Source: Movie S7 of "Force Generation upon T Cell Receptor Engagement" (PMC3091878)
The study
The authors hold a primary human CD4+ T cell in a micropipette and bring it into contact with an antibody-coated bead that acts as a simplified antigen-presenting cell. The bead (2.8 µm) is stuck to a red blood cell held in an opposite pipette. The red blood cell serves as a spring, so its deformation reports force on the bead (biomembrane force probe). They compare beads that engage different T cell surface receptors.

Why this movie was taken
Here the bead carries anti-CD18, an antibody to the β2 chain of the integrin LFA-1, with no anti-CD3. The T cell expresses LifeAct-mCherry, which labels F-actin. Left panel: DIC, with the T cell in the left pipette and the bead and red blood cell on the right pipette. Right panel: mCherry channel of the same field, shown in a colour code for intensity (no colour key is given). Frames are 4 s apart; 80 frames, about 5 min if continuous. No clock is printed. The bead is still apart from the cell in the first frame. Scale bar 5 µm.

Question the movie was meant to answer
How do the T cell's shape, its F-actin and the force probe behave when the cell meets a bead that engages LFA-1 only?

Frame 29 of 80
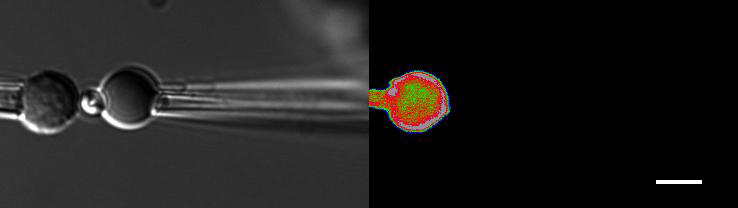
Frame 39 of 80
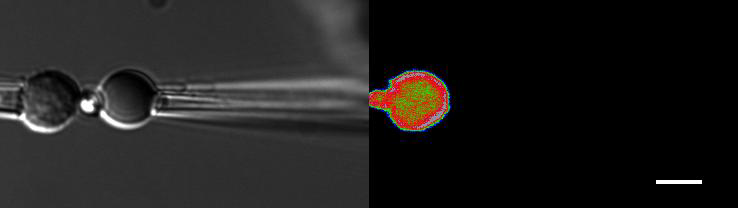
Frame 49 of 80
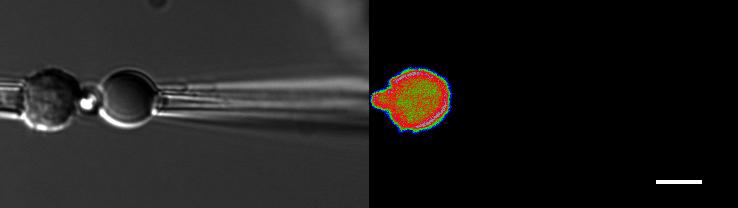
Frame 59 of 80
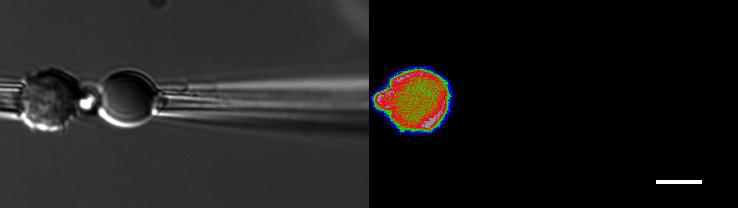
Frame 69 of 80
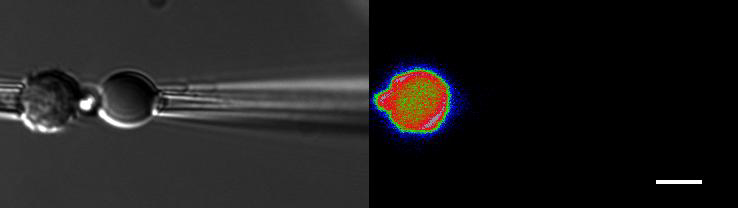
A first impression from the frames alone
The probe is slowly drawn toward the T cell without an actin focus at the bead. Seen: the red blood cell changes from round to slightly elongated and narrower. The bead creeps toward the T cell by a few tenths of a micron while the holding pipette does not follow. Narrowing levels off near 210 s. LifeAct is not concentrated at the contact meanwhile. Known: a stretched red blood cell lengthens and narrows, and β2 can couple to actin through talin. Inference: β2 bonds may let ordinary cortical tension pull weakly on the bead, so LFA-1 alone could support a passive pull while lacking the push seen with anti-CD3. Rivals are the refocus visible in the bead's changing appearance, red blood cell ageing, pipette pressure drift, and the bead sinking out of plane.

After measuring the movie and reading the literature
Integrin bead is slowly pulled toward T cell
In the one movie of a T cell touching a bead that grips only the integrin LFA-1, the red-blood-cell spring stretches by about half a micron over four minutes with no actin patch at the bead, which is the weak pull the authors already describe and plot.

A T cell that meets an anti-CD3 bead pushes it away before pulling. In the single anti-CD18 movie (one cell, one bead) no push is seen, and the probe slowly stretches. Tests that would decide the cause cannot be run: there is no long film of an untouched red cell, no isotype bead movie and no drug or talin data on anti-CD18 beads.

From pipette rim to the front rim of the red blood cell, the outer edge goes from 5.36 µm at contact to 5.87 µm in frames 75-80, and the inner edge from 4.40 to 5.08 µm. Before contact the operator refocused, which gives a focus control: outer length changed by +0.33 µm and inner by -0.1 to -0.2 µm. The later rise is larger, and goes the same way in both edges, so the elongation is real. My first, fixed-row measure failed in those defocused frames. An apparent 0.15 µm shortening after contact is absent from the inner edge, so I treat it as focus.

Two measurements weaken the story. The pipette drifts 0.2-0.3 µm away from the T cell, so a third to half of the stretch is the pipette easing back from a held bead. And the striking narrowing, 7.2 to 6.4 µm with a plateau near 215 s, cannot be trusted in size, because refocus alone changed that width by 0.7 µm. An untouched probe in S8 stayed within about 0.1 µm, but only for about 36 s.

F-actin does not gather at the bead: in 14 of 14 sampled frames the contact is no more than 0.07 palette ranks above the remaining rim, whereas the same measure reaches +1.74 with anti-CD3 and +1.16 with both antibodies. A diffuse actin contribution is not excluded.

A weak tensile load through the bead contact is likely. Its source is untested. Cortical tension through talin is one option; the cell spreading or slipping out of its own pipette is another, since its front advances and its tongue shortens.

The source paper already reports this: LFA-1 alone gives no push and 'only very low pulling loading rates' of about 0.2 pN/s for hundreds of seconds, and Figure 4B plots the elongation. At 50 pN/µm, assumed, this movie would give about 0.15 pN/s. A review by one of the authors repeats the value. Figure 6B shows, without comment, the absent actin focus. Nothing in the phenomenon is new. Score low.

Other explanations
1) Refocus or bead moving in z. Bead appearance changes between frames 23 and 45. Measured effect of refocus before contact: up to 0.7 µm on rim width, +0.33 µm on outer length, -0.1 to -0.2 µm on inner length. It can explain most of the narrowing and the early dip; it does not explain a same-direction rise in both edges. A true out-of-plane tilt of the probe is not excluded. ~10% as the whole cause of lengthening.
2) Pipette drift loading an adherent bead: 0.2-0.3 µm of collar retreat. A real contributor, roughly a third to half of the length gain; ~10% as main cause, since the front rim also moves toward the cell.
3) Adhesive spreading or the T cell relaxing out of its pipette: its right edge advances 78-79 to 82 px and its tongue shortens by 5 px, though display scaling may inflate the outline. ~30% as the main source of the pull.
4) Red cell ageing or pressure change: the only untouched control is short. In S8 frames 1-9 (~36 s) length stayed within ~0.1 µm. Minutes were not tested; ~15%.
5) Active actin-rich cup: against, no contact focus in 14 of 14 sampled frames by a measure that detects S6 and S8.

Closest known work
PMC3091878 (source, text and figures opened): same bead, probe and result, quantified and plotted. Left as new: nothing in the phenomenon; only a focus check and a within-frame actin comparison on this one movie. PMC4753286 (passages read): review by one of the authors, repeats 0.2 pN/s for LFA-1 alone, ascribes the weakness to absent inside-out priming, and says anti-MHC-I beads did not give the three phases. PMC5062559 (passages read): LFA-1 tension in migrating T cells, molecular sensor, not bead pulling. PMC8880789 (passages read): LFA-1/ICAM-1 forces of 4.7-19 pN in stimulated T cells on surfaces. PMC5068534 (not opened, search opening only): LFA-1 cross-linking alone on beads triggers T cell polarization.

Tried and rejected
Red cell width as force readout: refocus alone changes it by 0.7 µm. Fixed-row probe length as sole evidence: it failed in defocused frames 4-6, so replaced by rows set relative to the cell and both rim edges; some single rows there also jump (e.g. 6.6 µm at frames 5-8) and medians were used. Early 0.15 µm shortening as a hidden push: absent from the inner edge. Red cell body phase correlation: small shifts of about 50 nm toward the cell, dominated by shading. Rim apex peak: same direction but jumps by 200 nm. Top-colour fraction for actin: fades with display; at frames 16-21 it was about equal at contact and elsewhere. Arc extent in S8: noisy, unused. S1 as an untouched control was planned but not measured. A first script failed on a missing module.

